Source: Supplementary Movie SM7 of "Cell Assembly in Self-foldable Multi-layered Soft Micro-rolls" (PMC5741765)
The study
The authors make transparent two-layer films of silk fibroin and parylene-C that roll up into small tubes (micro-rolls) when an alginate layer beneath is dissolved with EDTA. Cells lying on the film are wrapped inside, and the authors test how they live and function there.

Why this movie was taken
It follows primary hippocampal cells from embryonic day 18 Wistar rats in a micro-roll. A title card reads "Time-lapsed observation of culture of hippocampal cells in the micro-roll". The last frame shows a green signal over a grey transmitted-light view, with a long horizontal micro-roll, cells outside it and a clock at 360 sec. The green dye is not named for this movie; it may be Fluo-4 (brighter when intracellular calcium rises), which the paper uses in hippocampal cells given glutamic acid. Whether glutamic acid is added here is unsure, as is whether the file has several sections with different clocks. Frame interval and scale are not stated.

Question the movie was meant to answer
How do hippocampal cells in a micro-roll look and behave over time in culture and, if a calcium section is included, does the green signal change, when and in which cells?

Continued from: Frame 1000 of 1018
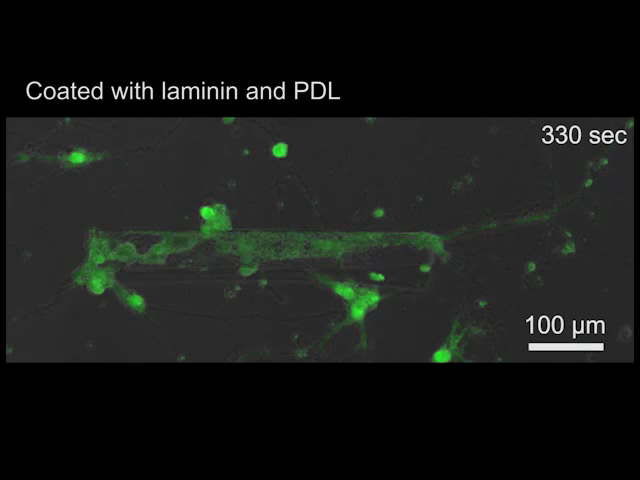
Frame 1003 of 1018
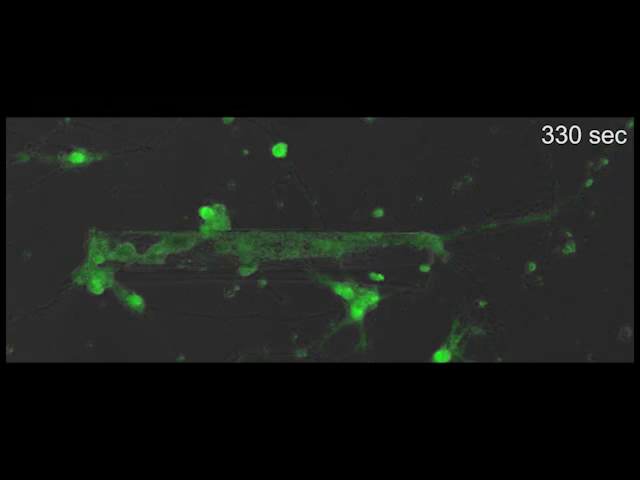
The hippocampal cells show no new calcium response here. The clock label stays at 330 sec but the images still advance by several seconds, and the strand in the roll, the clump at its first mouth and the outside clusters keep their outlines and essentially the same brightness.

This is too short to show whether the partial recovery in the roll continues or levels off, and the rounder cells near the first mouth are no stronger evidence of swelling than before. The roll remains about 40% above its starting signal, which would fit glutamate still keeping some receptors active.

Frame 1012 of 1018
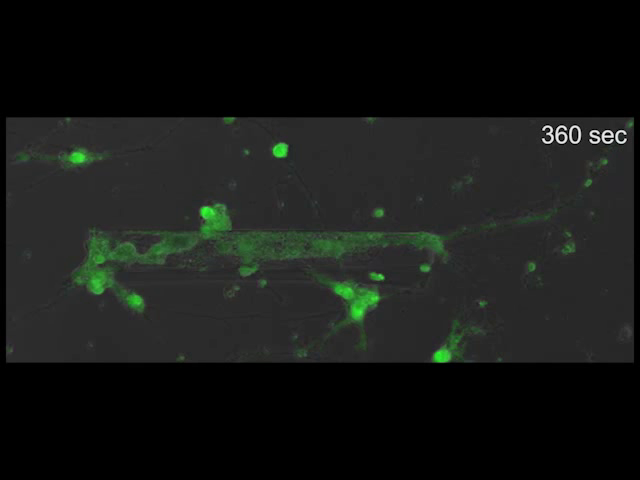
The hippocampal cells end the recording with calcium signal in the roll still raised and nearly level, rather than with a sharp second response. Into the 360 sec period the strand stays roughly 40–45% above its starting image, while the far-mouth process sits at or just below its own start and its outer part stays faint and broken. The outside somata remain close to their starting brightness, except the small cell beside the outside cluster, which stays about 1.4 times brighter.

A level above the start would fit slow glutamate-driven entry through receptors that remain partly active, roughly matched by pumps and exchangers. A focus shift that favours the roll and disfavours thin processes could give part of the same pattern, and without a washout, receptor blocker or vehicle these cannot be separated. The rounder cells near the first mouth do not enlarge further, so progressive swelling gains no support. No large soma abruptly loses dye, which argues against widespread membrane rupture within six minutes, but delayed excitotoxic death, which in other cultures takes far longer, is untested.

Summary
Hippocampal cells in the roll assemble through competition between cell-cell adhesion and wall anchorage, probably cadherins and actomyosin tension against integrin or PDL attachment. On laminin/PDL, dispersed cells at 3h20m gathered into three aggregates by 20h40m. Two fused between 29h20m and 31h20m, leaving two masses that were nearly stable by 42h00m to 47h20m, with a thin cable between them. In a separate roll coated with MPC, cells scattered along nearly the whole tube at 0h00m drew into patches, joined into one cord by 57h30m, then spread again to most of the tube by 170h00m, while links to outside cells formed and broke. A z-stack of another laminin/PDL culture showed dye-filled cells along the roll, with processes reaching neighbours beyond both mouths.

In the calcium section, glutamic acid was added at 0 sec. After about 40 sec without change, signal rose within roughly 15 sec, peaked near 60 sec, and decayed steadily to a low around 220–250 sec. The roll then recovered slightly and ended about 40% above its start, whereas thin processes fell to baseline or below. Receptor and voltage-gated calcium entry followed by pumping probably explains the rise and first decay.

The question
The movie answers partly. Culture behaviour is clear: cells aggregate, fuse and persist for days (frames 61–259, laminin/PDL; 263–532, MPC), and processes leave the mouths (559–739), although neurites are not identified by a marker.

A calcium section is included, and its signal does change (frames 811–1012). The strand in the roll nearly doubles, the far-mouth process rises about 2.7-fold, an outside cluster's somata gain about 15% and the brightest somata hardly change. The far process, outside cluster and far half of the roll lead the first-mouth half by about 6 sec, probably following the arriving solution. One small outside cell brightens late, mainly after 150 sec, and stays bright. The baseline is one held image; grey-image dimming, possible focus shifts and lack of a vehicle control leave absolute size, spontaneous activity and neuronal origin unsettled. The dye is unnamed, and synaptic activity is not shown.

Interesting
1. Aggregate fusion accelerates: the pair keeps an end-to-end length near 160 µm from about 27h20m to 30h00m, then shortens to about 100 µm by 32h00m. Cell-made cables may store tension until wall adhesion fails; straight, fasciculated neurites between clusters of rat hippocampal neurons have been proposed to carry such tension (PMC3222678). The motion is certain, the mechanism moderately likely. Cut the cables by laser, or inhibit myosin with blebbistatin, while imaging tubulin and adhesions.

2. Coating may set tissue form: separate aggregates on laminin/PDL, but a continuous cord on MPC whose front spreads at only about 1 µm per hour after about 110h. Weak anchorage could ease fusion, and glial growth could drive later spreading. Confidence is low, with one roll per coating and unequal durations. Use replicate rolls at matched density, N-cadherin blockade, EdU and neuronal and glial markers.

3. Roll and processes part company after the peak: the roll stays raised while thin processes, fine branches and a small cell body fall to or below their start. Clearance alone is unlikely to take signal below rest, so dye loss, bleaching, thinning or focus must contribute, and confidence in a biological difference is low. Use a ratiometric dye with a z-stack at each time, vehicle, AMPA/NMDA blockers and washout, and a membrane-integrity dye to test the late-brightening cell.

